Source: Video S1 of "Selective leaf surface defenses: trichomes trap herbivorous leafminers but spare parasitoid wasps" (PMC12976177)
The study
The authors use kidney bean (Phaseolus vulgaris), whose leaves carry hook-shaped, needle-shaped and small glandular hairs (trichomes). They release adult leafminer flies, parasitoid wasps or Drosophila melanogaster in cages with the plants, record where insects are found on them, remove trichomes from some leaves, and compare insect leg shape and thickness.

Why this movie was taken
It accompanies still pictures of single flies on leaves. It shows one live adult Liriomyza trifolii (a leafminer from a laboratory colony; sex and age not stated) on the abaxial (lower) surface of a true leaf with its trichomes. Single view in ordinary colour, no fluorescent marker; the field is a bright circle on black. The instrument is not stated for this movie. No clock or scale bar is visible in the first and last frames; frame interval and playback speed are not given. About half of the frames are duplicates. Overall brightness differs between the first and last frames.

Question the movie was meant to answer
How do the legs and body of a live fly behave on this hairy leaf surface, and does the fly change position?

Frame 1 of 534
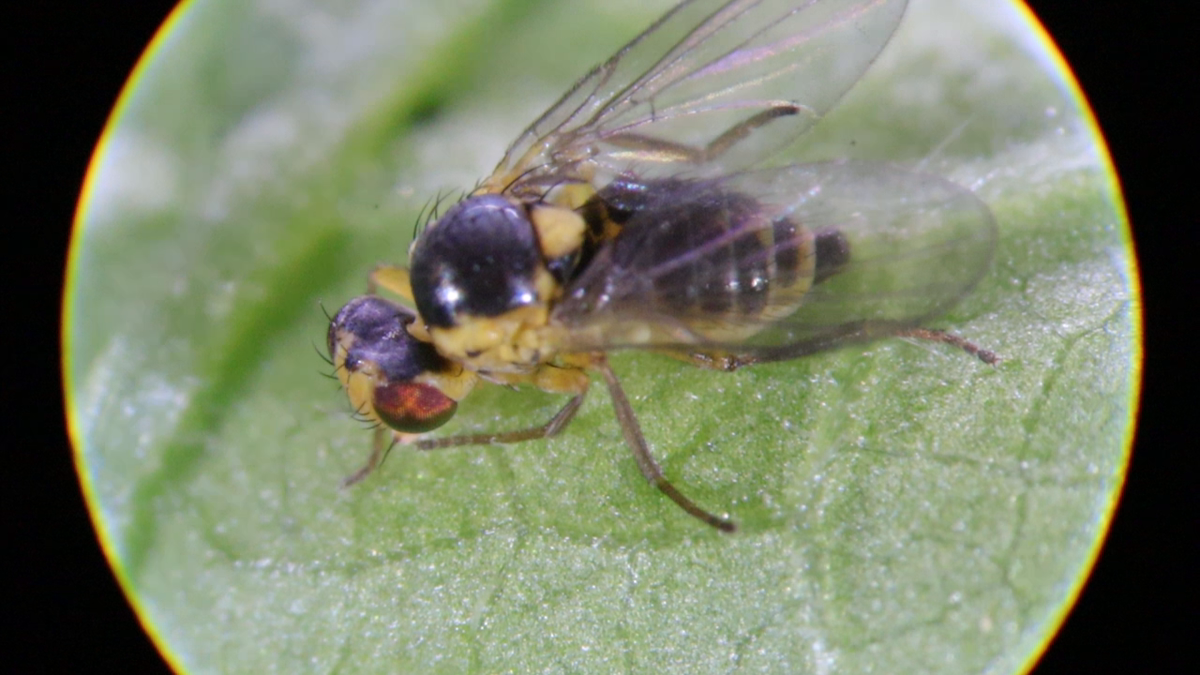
The system is a contact between two surfaces: the feet of an adult leafminer and the hairy lower epidermis of a bean leaf. Flies normally walk on six jointed legs, gripping with paired claws and adhesive pads at the tips of the tarsi, and the legs take turns lifting free. *Liriomyza* females depend on this mobility to puncture leaves for feeding and egg laying. Bean hairs can interfere: in earlier work on this same fly and plant, hooked trichomes impaled legs at the pretarsus and at the soft membranes between leg segments, and also caught mouthparts and ovipositors (PMC5705610). The movie can show whether this fly's legs release and carry the body forward, or whether they move while the body stays put.

At the start the fly is upright but splayed. A foreleg reaches forward under the head, the near midleg is braced out to the side, and a hind leg trails past the abdomen. Another leg is bent up behind the far wing, apparently off the leaf. The wings are spread apart rather than folded flat over the abdomen as in a resting fly, which could reflect struggle, grooming or a failed takeoff. The dark, tapering abdominal tip resembles a female's ovipositor sheath, so she is probably female.

The near foretarsus already has a leaf hair on it: a pale hair with a curled end rises beside the leg and hooks over the joint between the first and second tarsal segments. Whether its tip pierces the joint membrane is not resolved, and one frame cannot show that it bears load, so capture of that leg is likely but not established. No hair is resolved on the other feet.

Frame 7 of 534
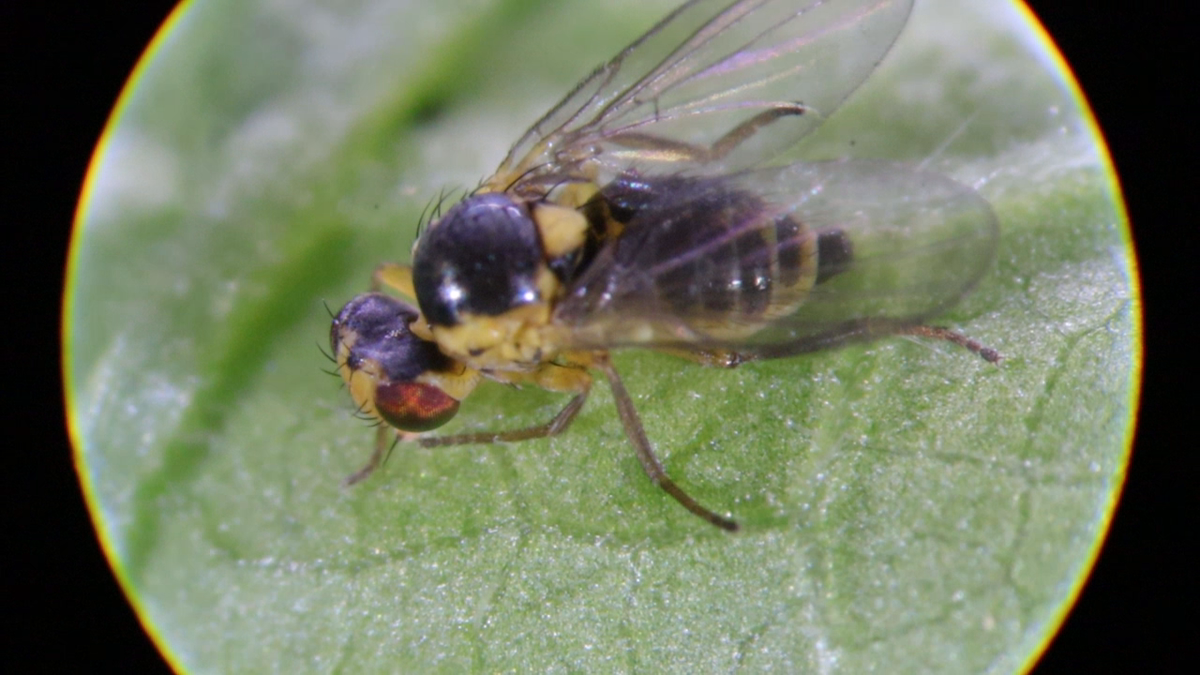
The fly holds still over this short interval. All the visible legs keep their posture: the foreleg stays reached forward under the head with the hooked hair still over its tarsal joint, the near midleg braced, the hind leg trailing, and the leg behind the far wing still bent up. The wings stay spread, and the head and thorax keep the same angle to one another. The tiny displacement of the animal is shared by the leaf around it, so it is the view that drifts and not the fly that moves.

This stillness neither supports nor rules out capture. A held fly may pause between bouts of pulling, but a free one may also simply stand, and this stretch samples very little real behaviour. It does make active grooming or wing beating unlikely at this moment, since either should move the legs or wings. The spread wings are therefore a held posture here, for a reason these frames do not reveal.

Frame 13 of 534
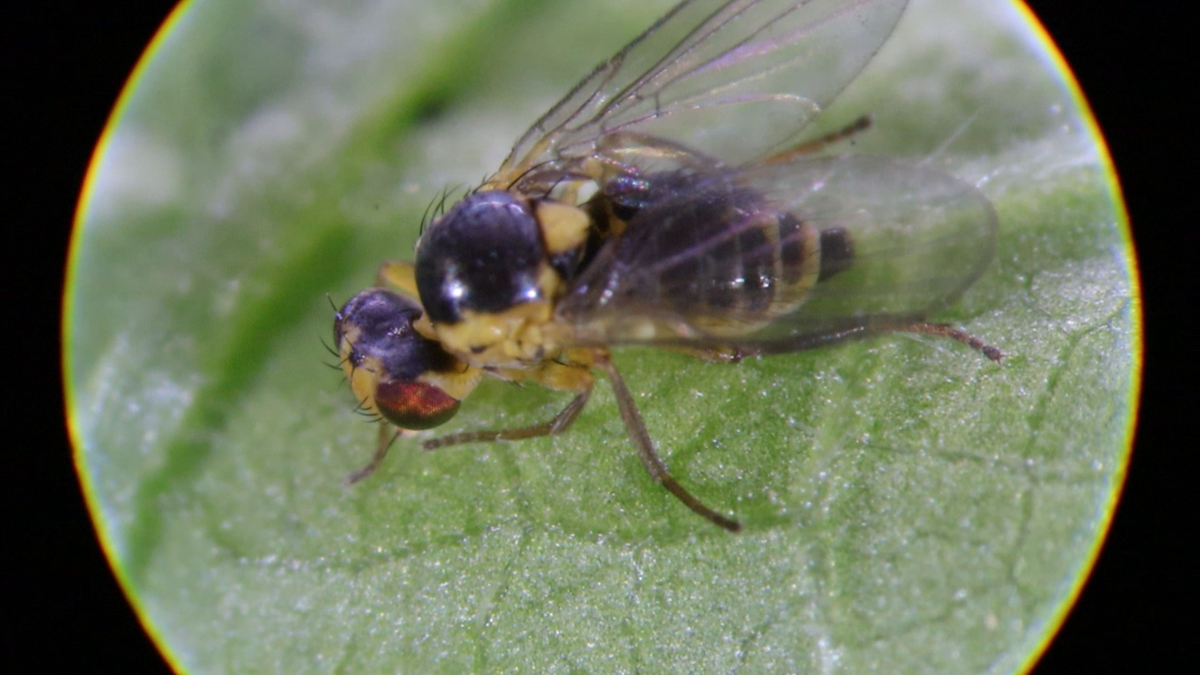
The fly breaks its stillness with one quick leg movement while its body stays put. The leg that was bent up behind the far wing, probably a mid or hind leg, straightens and sweeps back past the abdomen. It is smeared by motion in one frame, then holds the new, extended posture to the end of the interval. Such a fast swing followed by a hold implies a brief burst of muscle contraction at the leg's joints, and shows that this leg is not pinned along its length by hairs.

The foreleg and near midleg keep their footholds, the near hind leg still trails, and the thorax does not advance. A walking step would normally be coordinated with other legs and carry the body forward, so this is more likely a kick, a search for a foothold or a repositioning. Whether the extended foot has touched the leaf is unclear. The still legs could be gripping normally or held by hairs; one leg's movement cannot separate these.

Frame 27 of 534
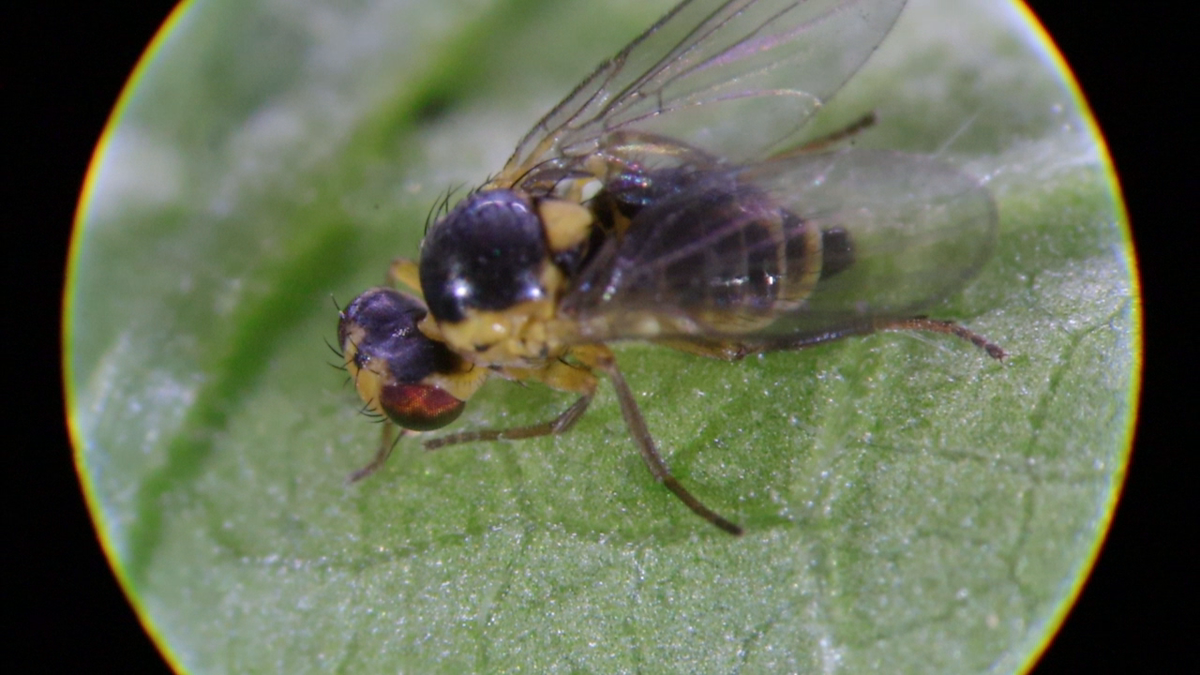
The fly goes back to holding its posture, so the kick did not start a walking step. The leg that swept back stays extended past the abdomen, and the visible foreleg, near midleg and trailing hind leg keep nearly the same joint angles and places on the leaf. Against the leaf, the head and thorax settle tailward by only about half a percent of body length and the near midfoot creeps outward by about one percent, which is slow relaxation after the kick rather than locomotion. A leg held out this long is either resting on the leaf or kept up by steady muscle tone, and its foot is too poorly seen to tell which.

The only other change is small: the near wing rides a little higher over the abdomen, exposing more of the hind leg beneath it. This is probably a slight adjustment at the wing hinge or a minor body roll, and certainly not a wingbeat. One brief leg movement between pauses fits either a fly standing quietly or one intermittently testing its hold. The hooked hair stays across the near foretarsus, but nothing pulls against it here, so capture remains unproven.

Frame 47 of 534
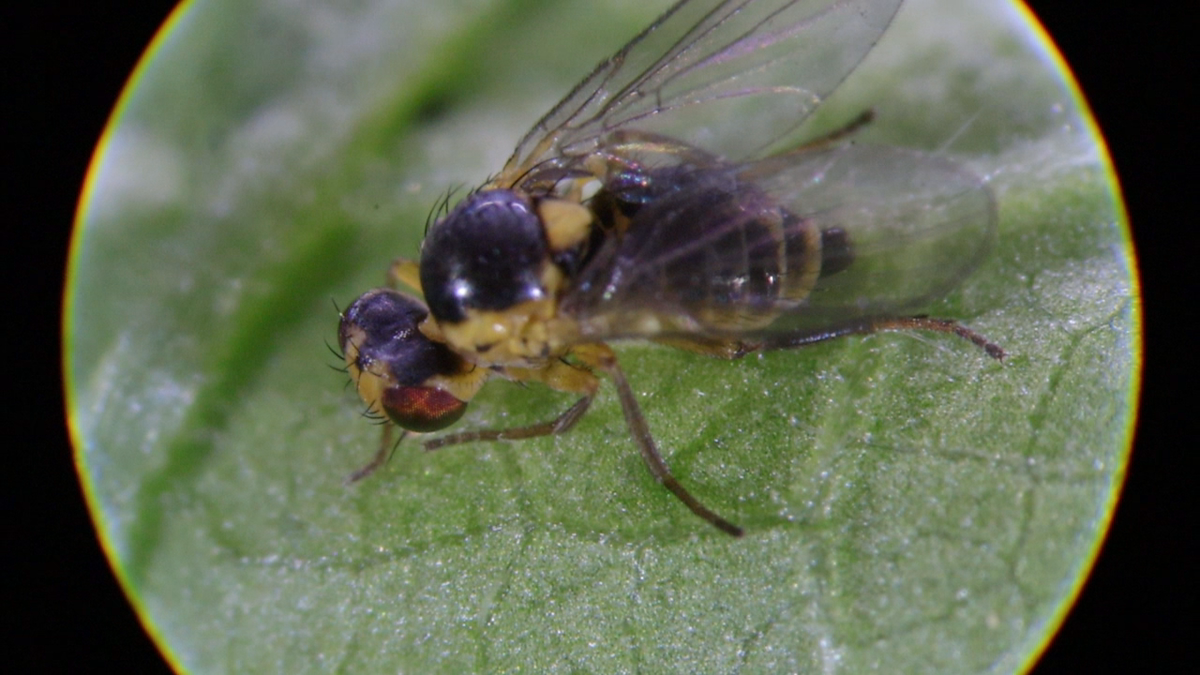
The fly stays still again, with no step, pull or wingbeat over this interval. The near midleg and the trailing hind leg keep their joint angles and their places on the leaf, and the leg that kicked earlier remains stretched behind the abdomen with hardly any shift at its tip. The head and thorax do not advance, and any change at the head is too slight to call a turn.

One addition to the earlier notes: two forelegs appear to be visible. The near one is bent forward with its tip by the eye, and the end of what is probably the far one projects beyond the face. Both hold still, so she is not rubbing her forelegs together or cleaning her head.

The wide stance probably needs little active effort if several feet rest on the leaf. The legs are not pulling against anything visibly, so this pause offers no test of whether hairs hold them.

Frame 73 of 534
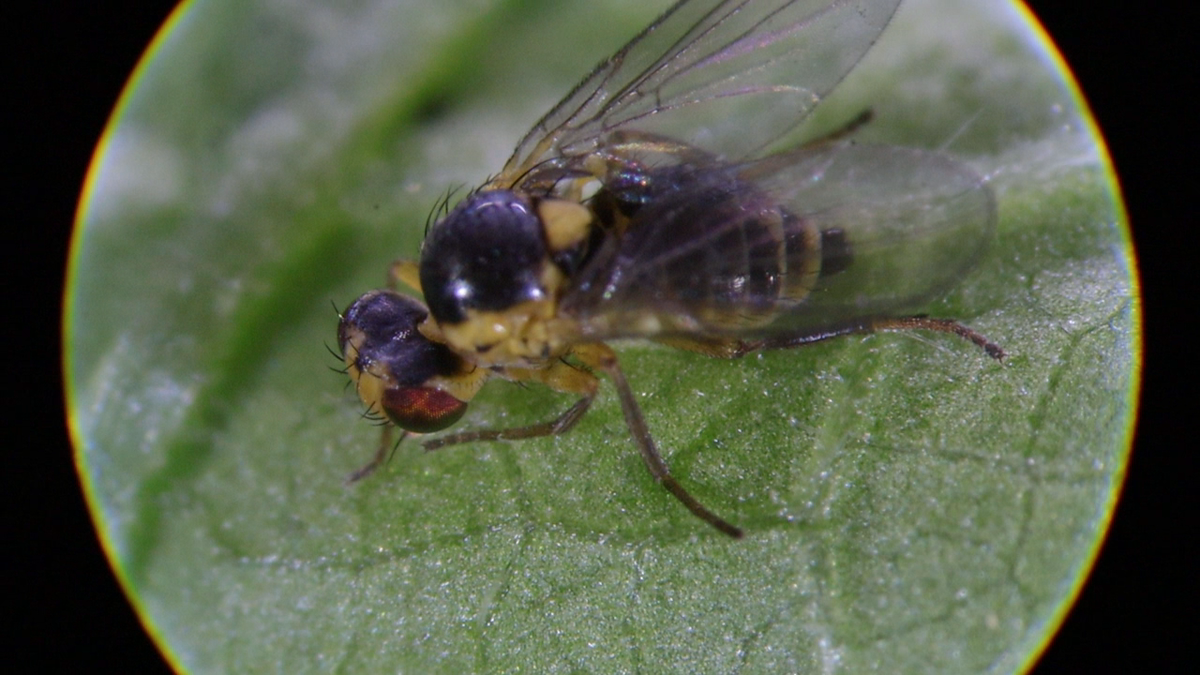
The fly remains motionless, extending the pause since its single kick. The forelegs, near midleg, trailing hind leg and the leg stretched behind the abdomen all keep their joint angles and foot positions, and neither the wings nor the head shift on the thorax.

The stretched leg has now kept its tip in place since shortly after the kick. That makes support by the leaf or its hairs somewhat more likely than a leg held in the air by muscle alone, though its foot is still not resolved.

The presumed ovipositor sheath points straight back and the abdomen does not bend toward the leaf, as *Liriomyza* females do when puncturing it, so she is not visibly feeding or laying here. A free fly at rest and a held fly between efforts would both look like this, so the pause does not show whether hairs restrain her.

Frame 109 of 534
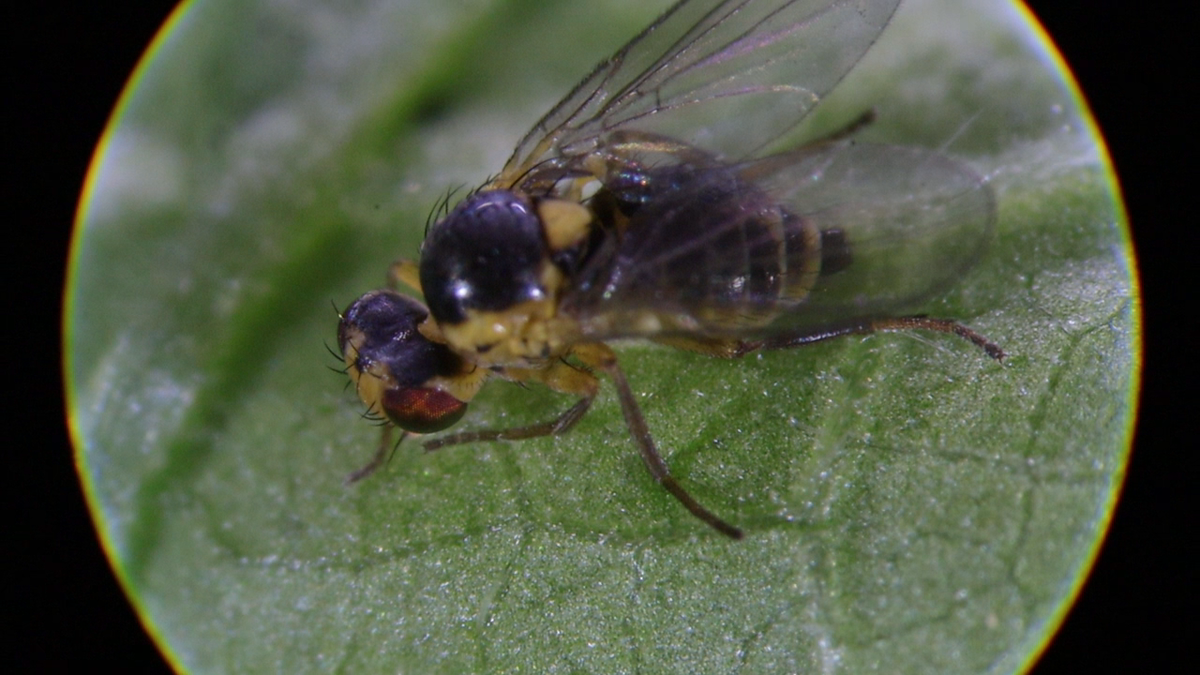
The fly remains motionless, so the pause since her single kick continues without a step, a pull, a wingbeat or grooming. Both forelegs, the near midleg, the trailing hind leg and the leg stretched behind the abdomen keep their joint angles and tips in place, and the wings stay spread at the same angle. The abdominal bands keep their spacing, so no pumping of the abdomen is visible at this sampling.

The body has not sagged and the head has not dropped toward the leaf, so the legs, or the leaf surface beneath her, are still supporting her. In insects, slow muscle activity and the stiffness of the leg joints can hold such a stance with little effort, which is probably part of what is happening here. Because no leg is pulling, this stretch does not test its attachment, and whether hairs hold her stays open.

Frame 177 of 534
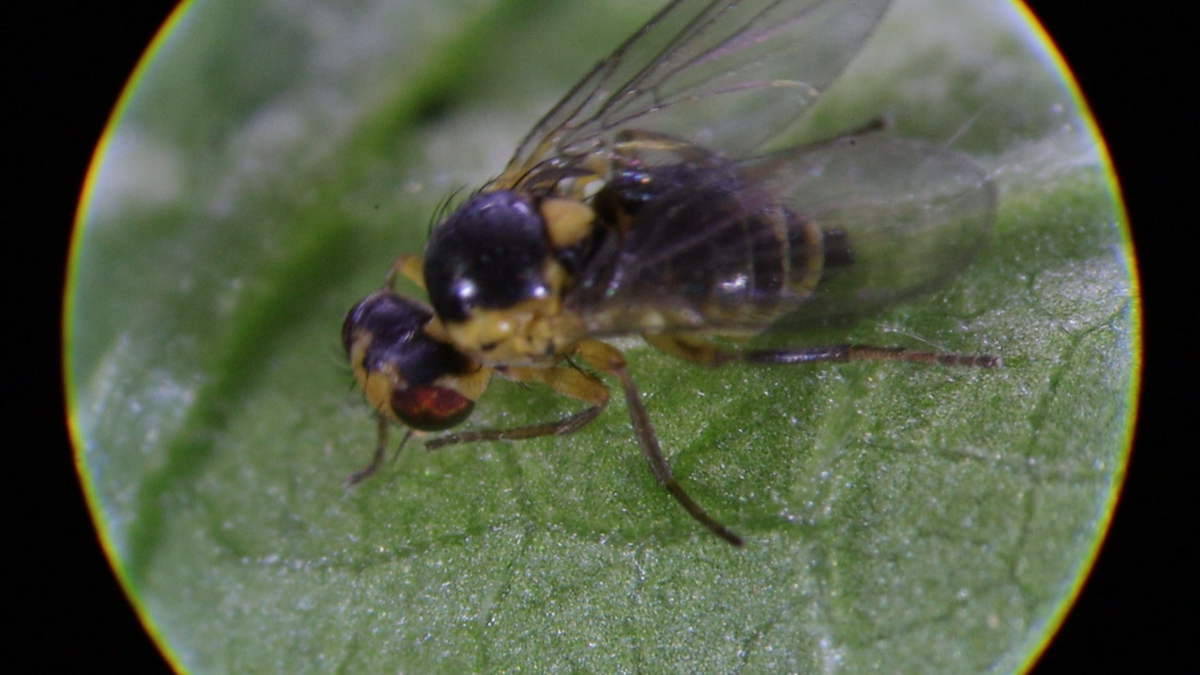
The fly ends her long pause by working the near hind leg, and this is the first movement that may load a foot against the leaf. Late in the interval the knee draws forward and toward the leaf, uncovering more of the femur. The arched tarsus straightens into line with the tibia, while its tip shifts only slightly. Muscles at the hip and knee are probably pulling the leg forward while the foot resists, drawing the jointed tarsus taut. Claws, adhesive pads or hooked hairs could all provide that resistance, and no hair is clearly seen gripping the foot. The leg is slightly blurred, so it may instead have been caught partway through a lift or repositioning.

The forefeet and near midfoot keep their places, while the head and thorax shift slightly backward and the leg behind the far wing moves back a little. The body is adjusting over planted feet rather than walking. This is weak support for an anchored hind foot; whether it releases next would be the better test.

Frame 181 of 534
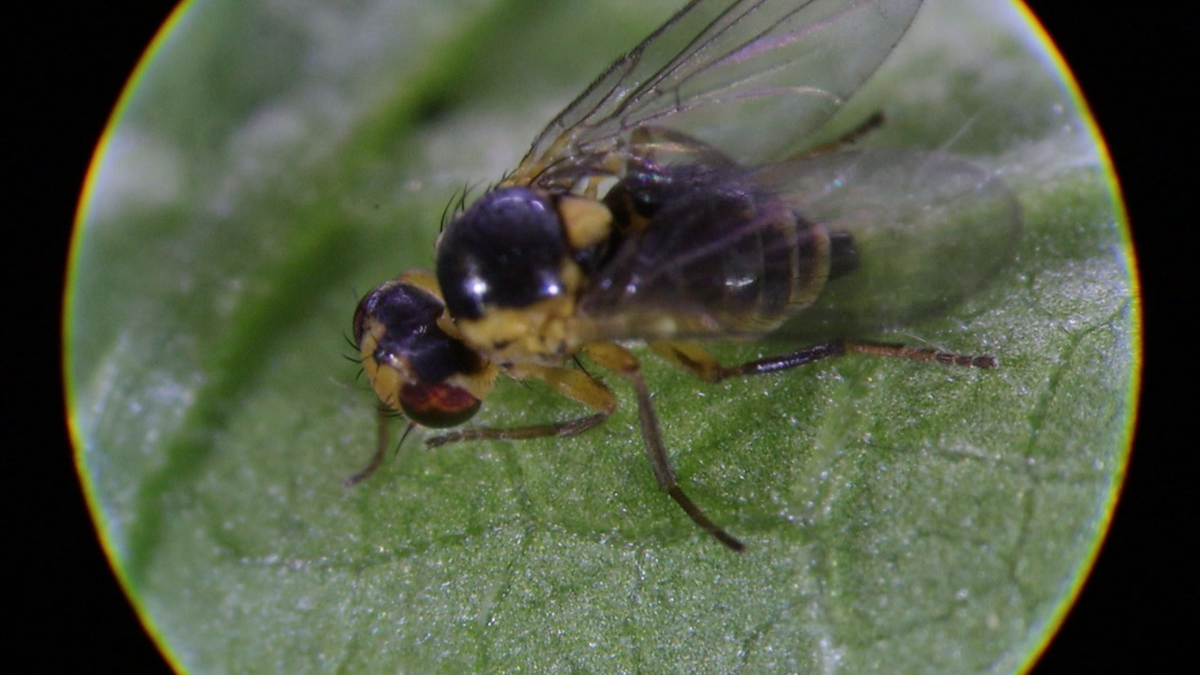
The fly shifts her body backward over planted feet: the trunk moves but no foot steps. Head, thorax, abdomen and wing bases all slide toward the tail by about two and a half percent of body length, smoothly and fastest at the start, while the tips of both forelegs, the near midleg and the near hind leg barely move. The legs absorb the shift at their joints. The near hind leg, nearly straight before, now bends at the knee and where the tibia meets the tarsus, as the body comes closer to its foot. The far foreleg's knee drops down behind the head.

Forelegs pushing, hind legs flexing, or both could drive this, so the movement is probably coordinated across several legs. The hind foot did not release, and its leg is no longer taut, so the earlier stretch was at most a brief pull. Several feet now act as fixed pivots. For most of them normal claw-and-pad grip would do this as well as hooked hairs. The near foretarsus differs, because the hooked hair stays over its joint and keeps its place on the leaf while the rest of the leg straightens behind it. The hair could therefore be what anchors that leg, although the claws beyond it may be gripping too.

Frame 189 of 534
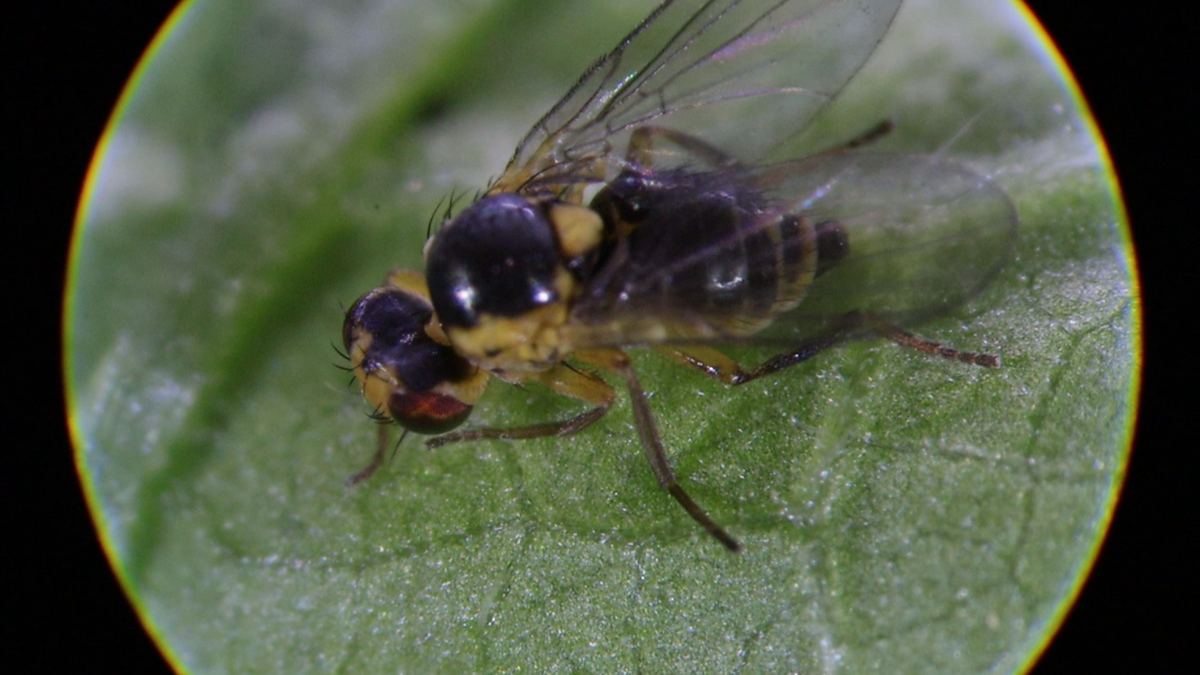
The fly now uses her wings as well as her legs, but her feet stay where they were. Both wings blur in their outer parts on several occasions and are sharp in between, while the thorax stays crisp, so the wings themselves are moving in brief, small strokes; this is the first visible wing activity. The trunk first settles slightly, then late in the interval slips forward, reversing some of the earlier backward shift.

The near hind leg works hardest. Its knee moves back and toward the leaf, and the ankle rises into a sharp bend between tibia and tarsus, yet the tarsal tip hardly moves. The folding is therefore probably active muscle work against a held foot, perhaps with the wings adding lift or thrust in an attempt to get away. Postural adjustment remains possible. This modestly strengthens the case for a firmly anchored hind foot, but whether hairs or her own claws and pads hold it is still unresolved.

